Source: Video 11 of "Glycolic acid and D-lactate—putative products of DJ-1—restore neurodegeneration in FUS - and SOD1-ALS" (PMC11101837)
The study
The authors grow spinal motor neurons from human iPSCs of healthy donors and ALS patients in microfluidic chambers, where axons grow through 900 µm microchannels away from the cell bodies. They film axonal organelles live and test how compounds affect them.

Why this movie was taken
It belongs to the test of riluzole, the standard ALS drug, given at 10 µM throughout the 21 days of maturation before imaging. Mitochondria are labelled with Mitotracker Deep Red, shown in a yellow-hot colour table. Four rows, top to bottom: control mock, control + riluzole, FUS mutant mock, FUS mutant + riluzole (the matching figure names the FUS line as FUS-eGFP P525L and the control as Ctrl1). Left column: distal channel end; right column: proximal end, nearer the cell bodies. Each panel is a single microchannel, typically holding a bundle of 5–20 axons. The printed clock runs from 0.3 to 119.7 s; the file has 200 frames, so about 0.6 s apart. Scale bar 10 µm.

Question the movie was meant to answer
How do mitochondria look and move at the distal and proximal channel ends in control and FUS-mutant axons, with and without riluzole?

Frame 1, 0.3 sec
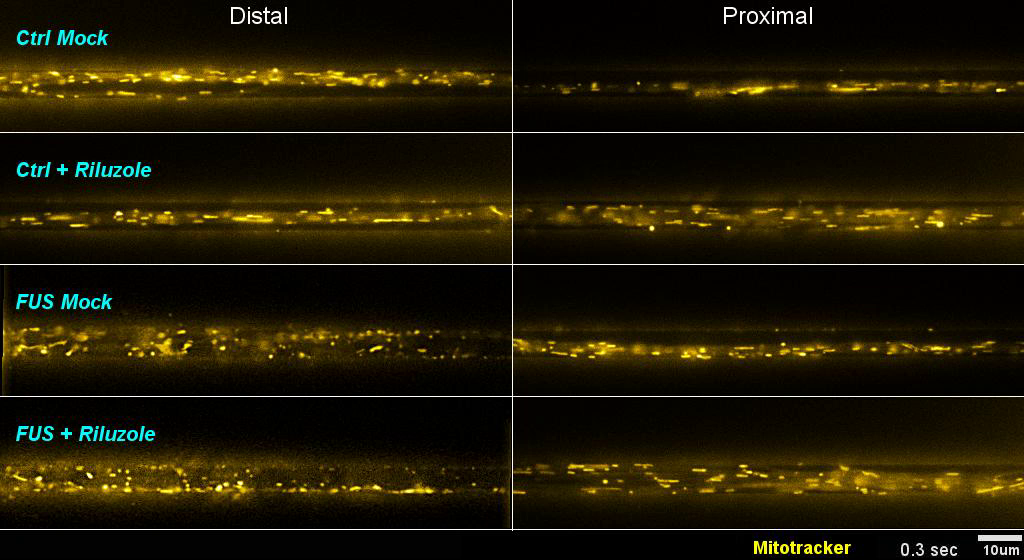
Spinal motor neurons have sent bundles of axons through these microchannels, and mitochondria are spaced along them to supply ATP and buffer calcium far from the cell bodies. In healthy axons, kinesin-1 carries mitochondria outward along microtubules and dynein carries them back, while many stay docked; fission and fusion set their length. Mitotracker Deep Red enters mitochondria largely because of their membrane potential, so the labelled organelles were probably polarized when they took it up, though brightness here is not a calibrated measure of potential. The movie will test whether mutant FUS, an RNA-binding protein, disturbs mitochondrial shape and traffic, where along the axon it does so, and whether chronic riluzole, which mainly dampens sodium currents and glutamate release, changes that.

At the start, control axons hold many slender mitochondria aligned with the axon at both ends, with or without riluzole. FUS-mutant axons differ along their length: proximally they still carry many rods, mixed with shorter pieces, whereas distally most mitochondria are dots or short rods, with a few longer, curved ones. The distal dots persist with riluzole, so there is no obvious rescue of shape. Excess fission, reduced fusion or swelling could each produce them. Overlapping axons hide individual tracks, and motility cannot be judged from one frame.

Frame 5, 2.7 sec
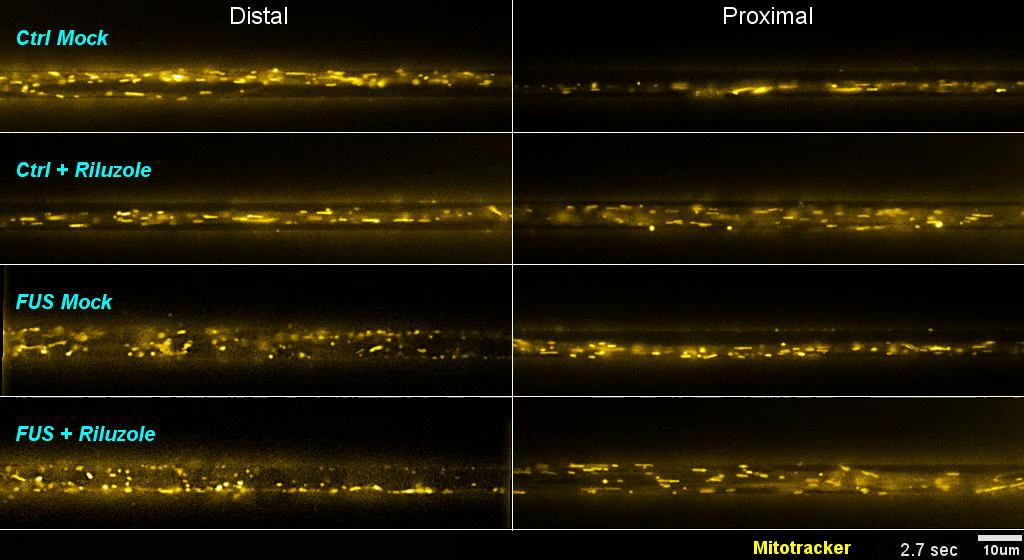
Most axonal mitochondria stay docked over these 2.4 s, in both genotypes and with or without riluzole, but motors are already hauling a few. In distal riluzole-treated control axons, a long rod glides steadily along the lower side of the bundle by about 4 µm (roughly 1.7 µm/s), and in the lower distal axon of the mock control a rod advances about 2 µm. Proximal FUS-mutant axons also transport: without riluzole, a slender mitochondrion moves about 2.5 µm past its neighbours, close to 1 µm/s. The still majority probably reflects anchoring, for example by syntaphilin on microtubules, although pausing mitochondria would look the same.

In a small distal cluster in riluzole-treated control axons, a dot near its neighbours becomes a longer, brighter profile. A short displacement that brings two organelles into line would explain this, and it is no evidence of fusion, because mitochondria in overlapping axons can merge optically.

Distal FUS-mutant dots largely keep their positions and shape with or without riluzole, so their roundness is not a momentary effect. Whether they move less than control mitochondria needs a longer interval.

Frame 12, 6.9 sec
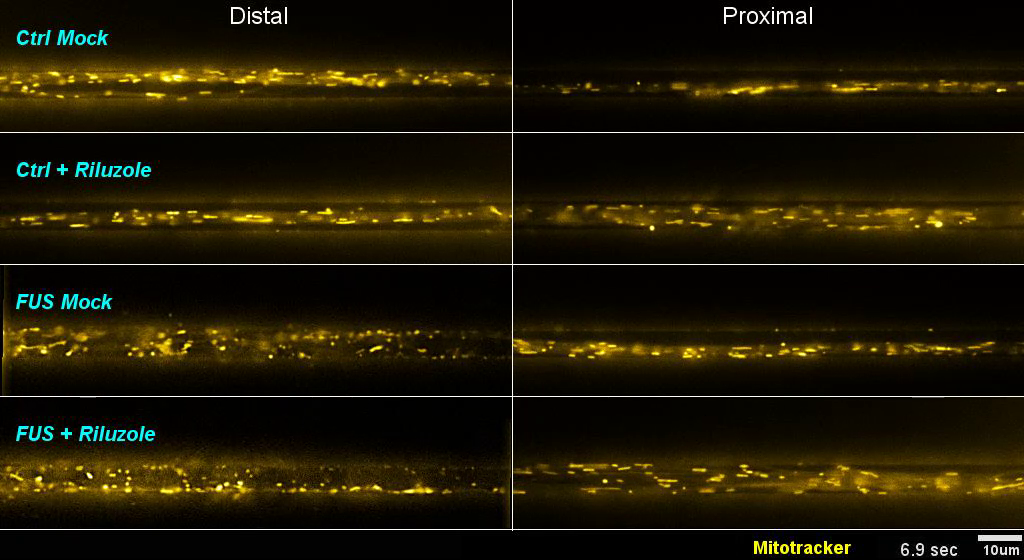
Motors are hauling mitochondria along microtubules past docked neighbours in control axons and in proximal FUS-mutant axons. In the lower distal axon of the mock control, a rod advances about 4 µm in 4.2 s, roughly 1 µm/s, while the mitochondria ahead of it stay put, so the rod moved and the axon did not drift. The movie does not mark which way the cell bodies lie, so kinesin and dynein cannot be told apart.

In distal riluzole-treated control axons, two bright mitochondria set off one behind the other, one of them out of the small cluster, at over 2 µm/s, fast for mitochondria. The earlier merging there was thus probably a passing organelle, not fusion. The long rod keeps running the opposite way at about 1.3 µm/s. Opposing runs probably mean that both motors work after chronic riluzole.

Proximal FUS-mutant mitochondria without riluzole also run both ways, one by about 7 µm and another by about 5 µm, and with riluzole one rod begins to move. Distal FUS-mutant dots show no comparable run under either treatment, although seconds of sampling cannot establish a defect.

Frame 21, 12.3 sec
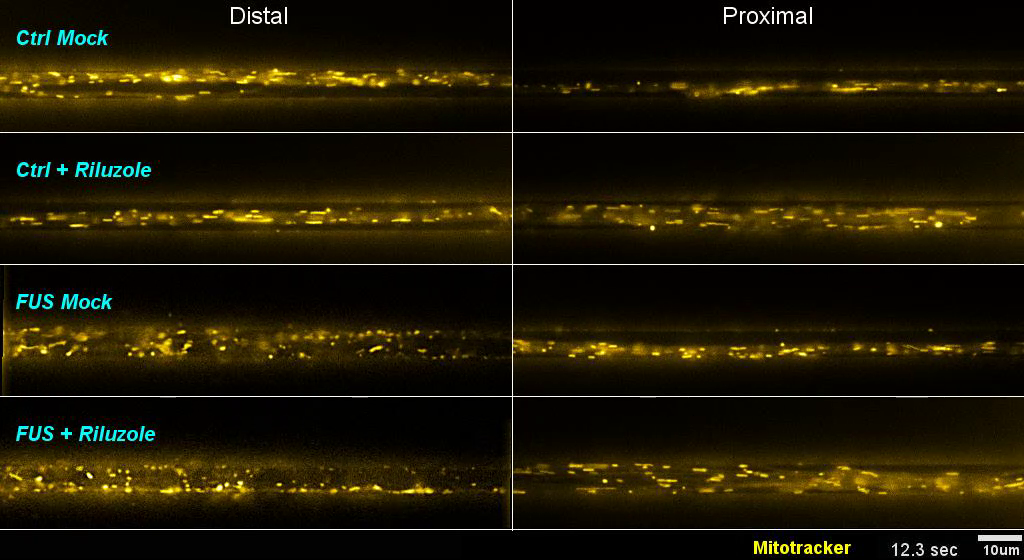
Motors keep the control runner moving for a second interval, so this is sustained transport, not a brief hop. In the distal mock control, the rod in the lower axon advances about 6 µm in 5.4 s, at just over 1 µm/s, and draws level with a docked mitochondrion. A dot is left behind, a docked neighbour it had been hiding and not a fragment split off by fission, since it was there before the runner arrived.

In distal riluzole-treated control axons, the two fast mitochondria travel a further 10 and 14 µm, roughly 2 and 2.6 µm/s, passing stationary rods on the way, while the long rod covers about 7 µm the other way. Proximally, another mitochondrion in these axons runs about 6 µm. Chronic riluzole therefore does not abolish fast transport at either end.

The mutant's proximal axons transport as well: with riluzole, a rod runs about 10 µm past docked neighbours at nearly 2 µm/s, and without it the earlier runner slows to about 0.5 µm/s. Distal FUS-mutant mitochondria remain almost in place under both treatments, apart from one creeping by less than 2 µm with riluzole, so the loss of long runs looks confined to distal axons.

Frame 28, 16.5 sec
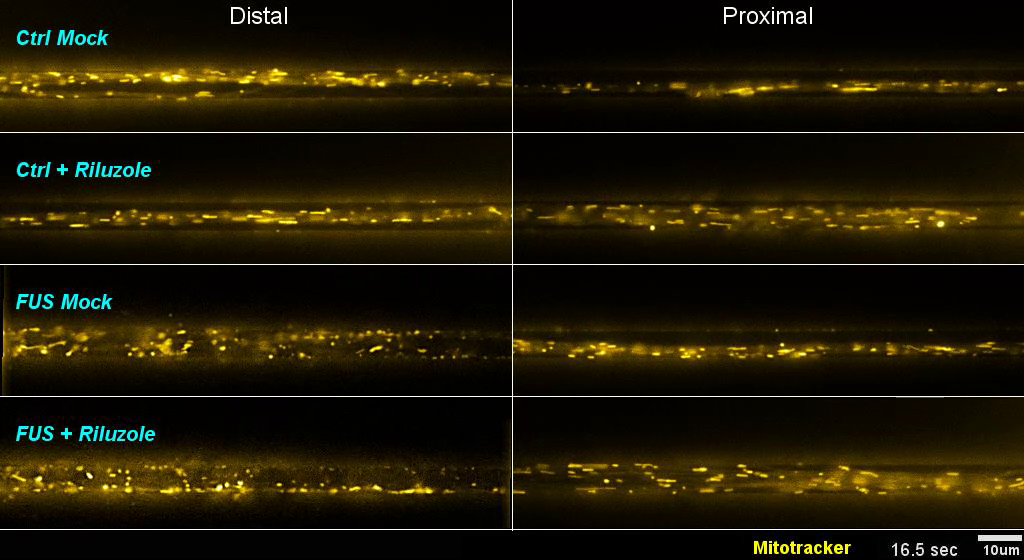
Motors haul mitochondria both ways in the distal riluzole-treated control axons, and the opposing runners now meet. The long rod continues against the other traffic, covering nearly 7 µm in 4.2 s (about 1.6 µm/s). The two fast mitochondria, moving the other way, slow and become hard to separate as they reach docked mitochondria. Axonal microtubules normally share one polarity, so opposing runs probably mean that kinesin and dynein both work after chronic riluzole, although which run is outward remains unknown.

In the mock control's lower distal axon, the runner leaves one docked mitochondrion and reaches the next, about 4 µm on, slowing to about 0.8 µm/s. The brief bridge between the two followed by their separation fits passing, not fusion.

Proximal FUS-mutant axons transport just as fast: one mitochondrion covers about 9 µm without riluzole and another about 7 µm with it, both near 2 µm/s. Distal FUS-mutant dots and curved mitochondria mostly stay put. With riluzole, one thin rod pushes an end out by about 1 µm, so some motor force probably acts on an organelle that stays tethered. Their stillness cannot tell failed motors from excess docking.

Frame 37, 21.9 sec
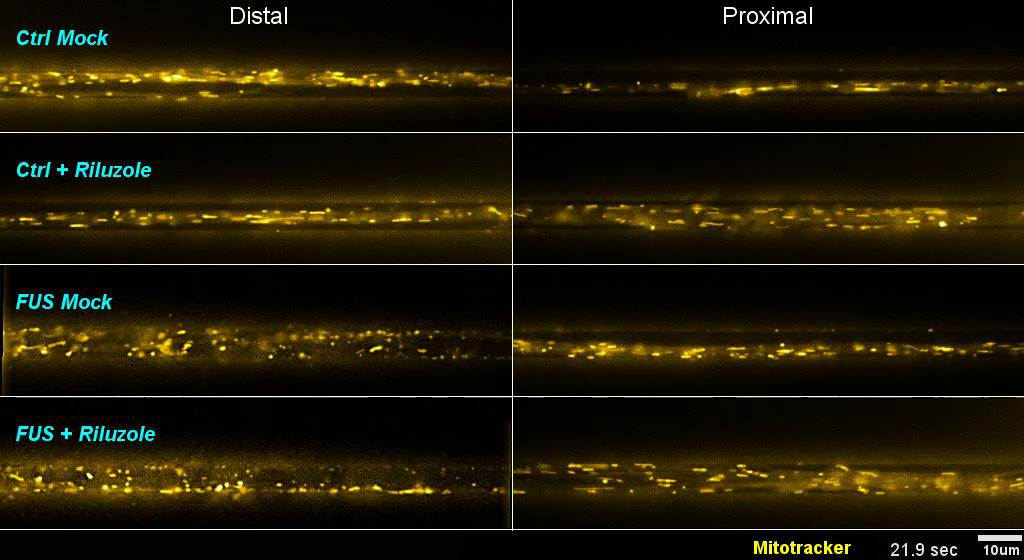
Most mitochondria remain anchored, and the mock control shows how a run can end: in the lower distal axon, the runner stops alongside a docked mitochondrion instead of travelling on. The docked profile now reaches about 2 µm further than before and holds that length, so the runner probably parked partly overlapping it. Local capture by an anchor or a loss of motor drive could each explain the stop; fusion is not shown.

Riluzole-treated control axons keep transporting. Distally, the long rod covers another 6 µm at about 1.1 µm/s. Proximally, one mitochondrion runs about 9 µm at up to 1.7 µm/s while another leaves the opposite way. A large, bright, round body there shifts by less than about 0.5 µm. It could be a swollen mitochondrion, a tight cluster or one engulfed for degradation, and it shows that roundness is not exclusive to FUS-mutant axons.

Proximal FUS-mutant axons are active too: without riluzole, two mitochondria move in opposite directions by about 8 and 5 µm, and with riluzole a rod covers about 7 µm. Distal FUS-mutant dots stay put, with only a very dim profile creeping at about 0.5 µm/s without riluzole. Stillness is therefore a distal trait of the mutant.

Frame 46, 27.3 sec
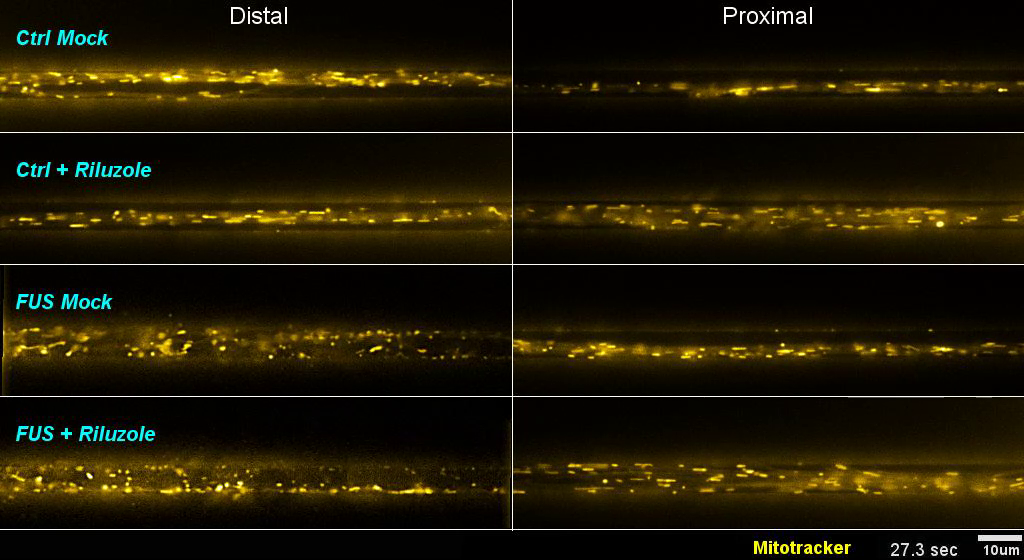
Motors keep a small mobile pool going while docking dominates at both ends. In distal riluzole-treated control axons, the long rod covers about 5 µm at 1 µm/s, still on the same course. In the distal mock control, a mitochondrion in the upper bundle advances about 5 µm, and another elsewhere in the bundle runs about 6 µm the other way.

In the proximal mock control, a small mitochondrion in the sparse stretch shifts by about 2 µm and comes to lie beside another. This is probably local transport in neighbouring axons, without evidence of fusion. In proximal riluzole-treated control axons, the large round body moves about 0.5 µm while adjacent rods stay put, far slower than the runs and as expected for a tethered organelle.

Proximal FUS-mutant axons without riluzole carry one mitochondrion about 9 µm at 1.7 µm/s and another about 6 µm the opposite way, so both motors probably work there; with riluzole, a rod slows to about 0.6 µm/s. Distal FUS-mutant dots keep their places and shapes under both treatments, except that the thin riluzole-treated rod pushes out an end again. With control and proximal mutant traffic running beside them, their stillness is informative.

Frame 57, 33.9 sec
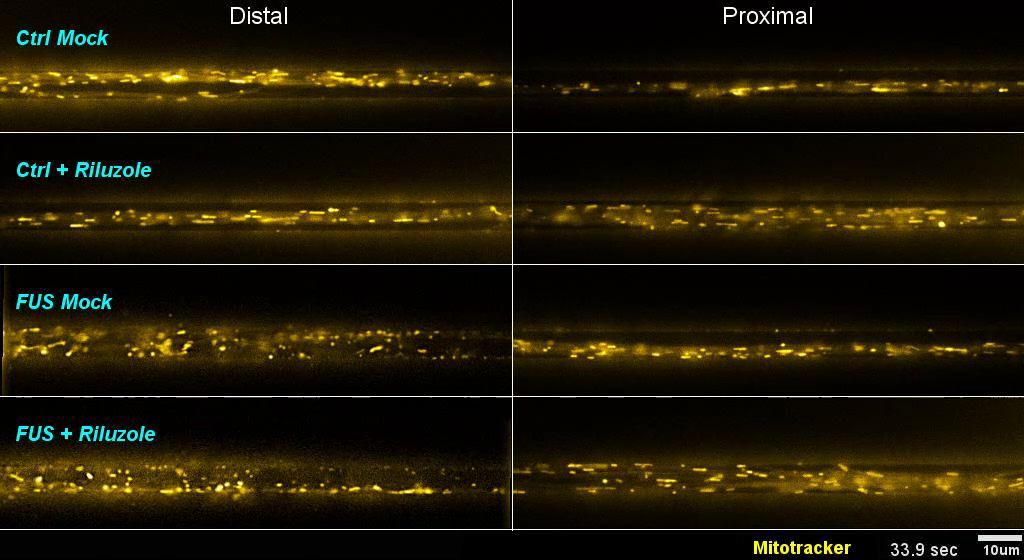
Long-range transport is under way in control axons and in proximal FUS-mutant axons. In distal riluzole-treated control axons, the long rod covers another 6-7 µm at about 1 µm/s, while a second mitochondrion leaves the crowded middle of the bundle and runs more than 11 µm the other way at about 1.7 µm/s. Proximally, a mitochondrion slides about 6 µm toward the large round body, which only wobbles by less than 0.5 µm and so still looks tethered.

Proximal FUS-mutant rods run just as well: with riluzole, one covers about 13 µm at 2 µm/s past docked neighbours, and without it two travel about 8 µm each in opposite directions. Mutant FUS has therefore not disabled mitochondrial motors along the whole axon.

In the proximal mock control, the two small mitochondria that had come side by side no longer line up, one having moved back by about 2 µm, which supports passing over fusion. Distal FUS-mutant dots and curved mitochondria hold their positions and shapes with or without riluzole; the thin riluzole-treated rod merely draws its end back. Their persistent roundness points to a stable remodelling, but not to its cause, and riluzole shows no visible rescue.

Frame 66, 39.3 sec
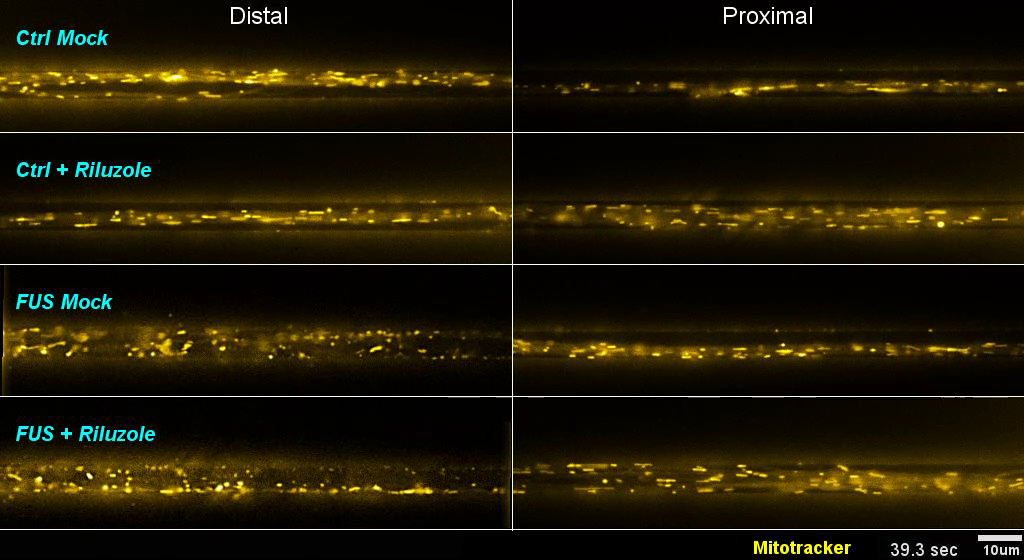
Motors sustain opposing runs in the distal riluzole-treated control axons, while the docked majority holds in every condition. The long rod crosses a gap between docked groups and covers about 7 µm at 1.2 µm/s, and the mitochondrion running the other way covers about 8 µm at 1.5 µm/s before reaching a docked neighbour. Where either draws level with a docked rod, the two look like one longer profile, which is passing and not fusion.

Proximal mutant axons match this. With riluzole, a FUS-mutant rod covers about 10 µm at nearly 2 µm/s; without it, one runner reaches a row of aligned rods and another moves about 6 µm the opposite way. In proximal riluzole-treated control axons, a mitochondrion moves about 5 µm toward the large round body.

Distal FUS-mutant dots and curved mitochondria keep their arrangement and shapes through about 39 s, with or without riluzole, apart from the thin riluzole-treated rod pushing out once more. Transport elsewhere has outlasted the first seconds of filming, in mutant axons as well as control ones, so imaging has not simply stopped traffic, although distal mutant axons could be more sensitive to light. The clearest genotype difference remains distal.

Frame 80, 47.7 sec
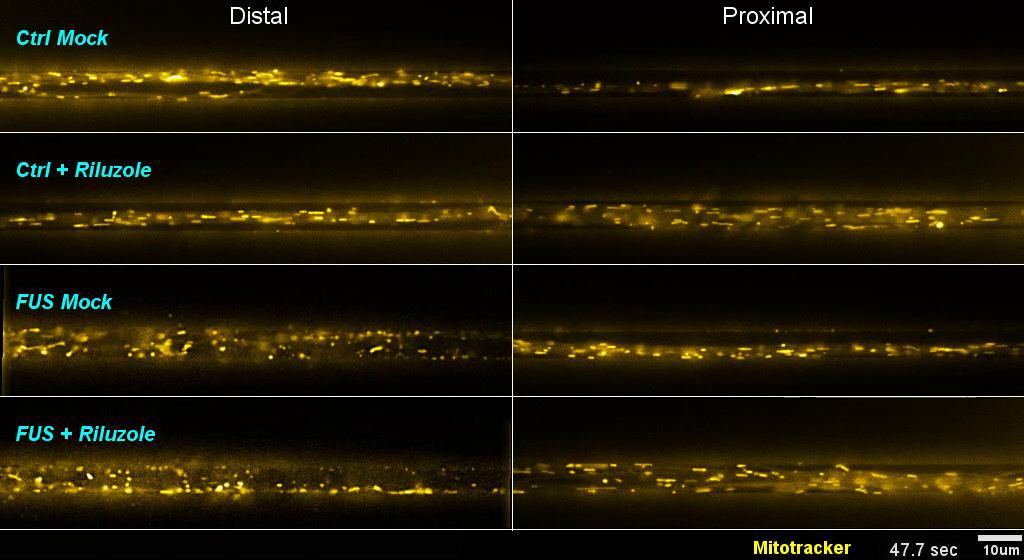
Motors carry the long control rod on past docked neighbours. In distal riluzole-treated control axons it covers about 11 µm in 8.4 s, at 1.3 µm/s, while the mitochondrion that had run the other way turns back by about 4 µm, so one organelle can reverse within seconds, probably by switching between opposing motors.

In the lower distal axon of the mock control, the profile where the earlier runner parked lengthens by about 1.5 µm. Two overlapping mitochondria sliding apart, or one being stretched against its anchor, would both explain this; growth is unlikely in seconds. In the upper bundle, another mitochondrion advances about 8 µm.

Proximal FUS-mutant axons now show some of the liveliest traffic. With riluzole, one rod covers about 13 µm and a second about 17 µm in the same direction, at 1.6 and 2 µm/s. Without it, a mitochondrion enters the field while another covers nearly 10 µm the other way at about 1.1 µm/s. Distal FUS-mutant dots and curved mitochondria still hold their places and shapes under both treatments, with only the thin riluzole-treated rod shuttling by a micrometre or two. Riluzole has visibly restored neither shape nor sustained runs there.

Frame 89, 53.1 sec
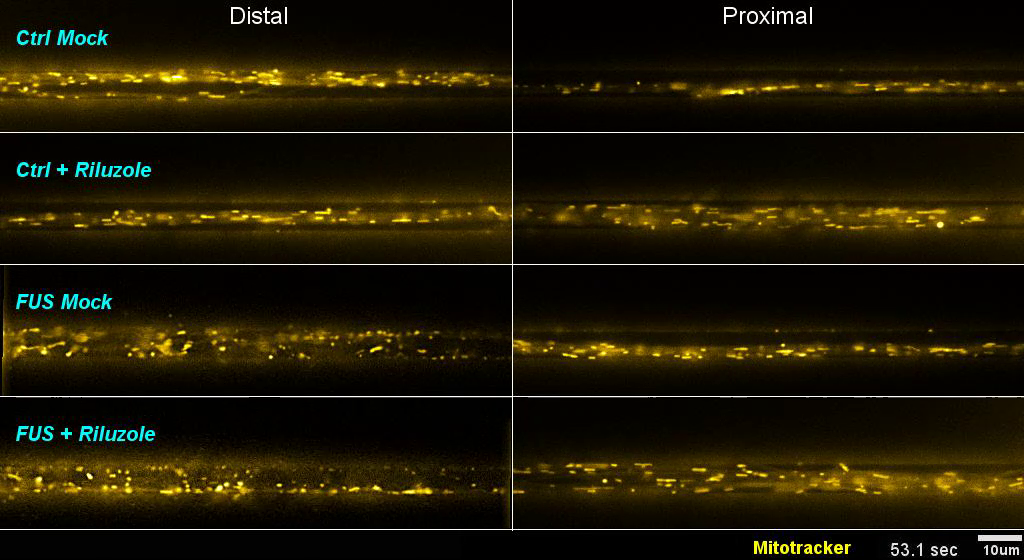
Transport pauses for one runner and continues for others. In distal riluzole-treated control axons, the long rod halts among docked mitochondria for most of these 5.4 s, so even a sustained run includes stops. Proximally, a rod beyond the large round body slides toward it by nearly 3 µm and partly overlaps a neighbour. At about 0.5 µm/s this is slower than the distal runs; a motor working against drag or partial tethering would explain it. The overlap is no evidence of fusion, because the two may lie in different axons. The round body holds its place, so this is not drift of the whole bundle.

Proximal FUS-mutant axons keep transporting under both treatments. With riluzole, one rod covers about 11 µm at 2 µm/s, and a second runs about 6 µm and then stops. Without it, one mitochondrion advances about 6 µm while two move 4 and 6 µm the opposite way. These displacements follow straight tracks past stationary rods, so overlap does not explain them.

Distal FUS-mutant dots and curved mitochondria stay in place through about 53 s with or without riluzole, so neither their shape nor their motility shows visible rescue.

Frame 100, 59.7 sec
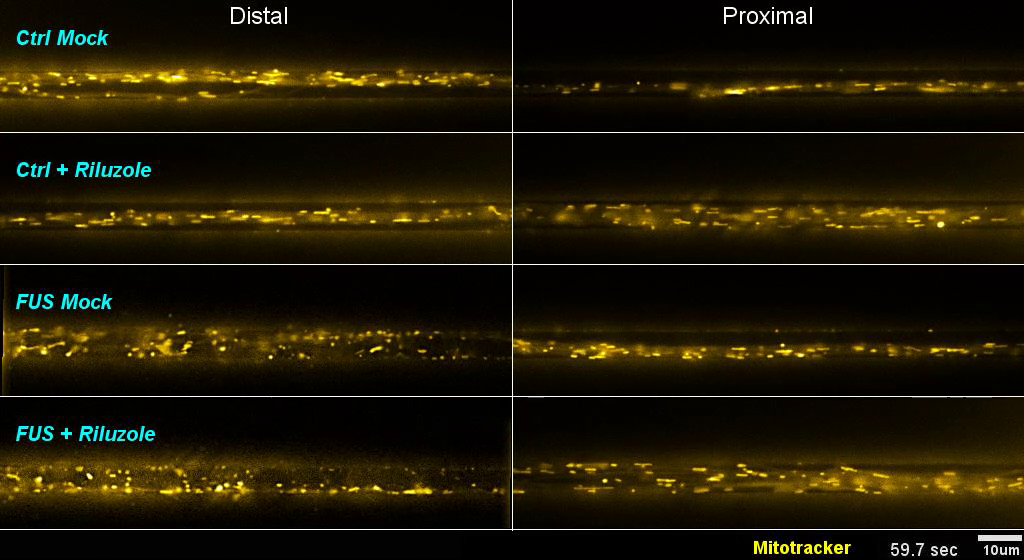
Motors restart the long rod in distal riluzole-treated control axons: after its pause it moves off in the same direction and covers about 6 µm. Resumption without reversal suggests that the same motor re-engaged. Proximally in these axons, the rod that had slid toward the large round body turns round and runs about 5 µm away from it, so opposing motors probably act on one organelle.

In proximal FUS-mutant axons without riluzole, one mitochondrion advances about 8 µm at 1.2 µm/s while two others move about 7 µm each the other way at 1.0-1.1 µm/s. Bidirectional transport therefore persists in these proximal axons. With riluzole, the earlier fast rod slows to about 0.9 µm/s as it nears the end of the field, and another mitochondrion moves about 5 µm behind it.

Distal FUS-mutant dots and curved mitochondria keep nearly the same arrangement through about 60 s under both treatments. Half the movie has now passed without a bright mitochondrion making a long run among them, while proximal parts of mutant channels show several at once. That makes a distal arrest likelier than a general loss of motor function, and riluzole has visibly restored neither elongated shape nor traffic.

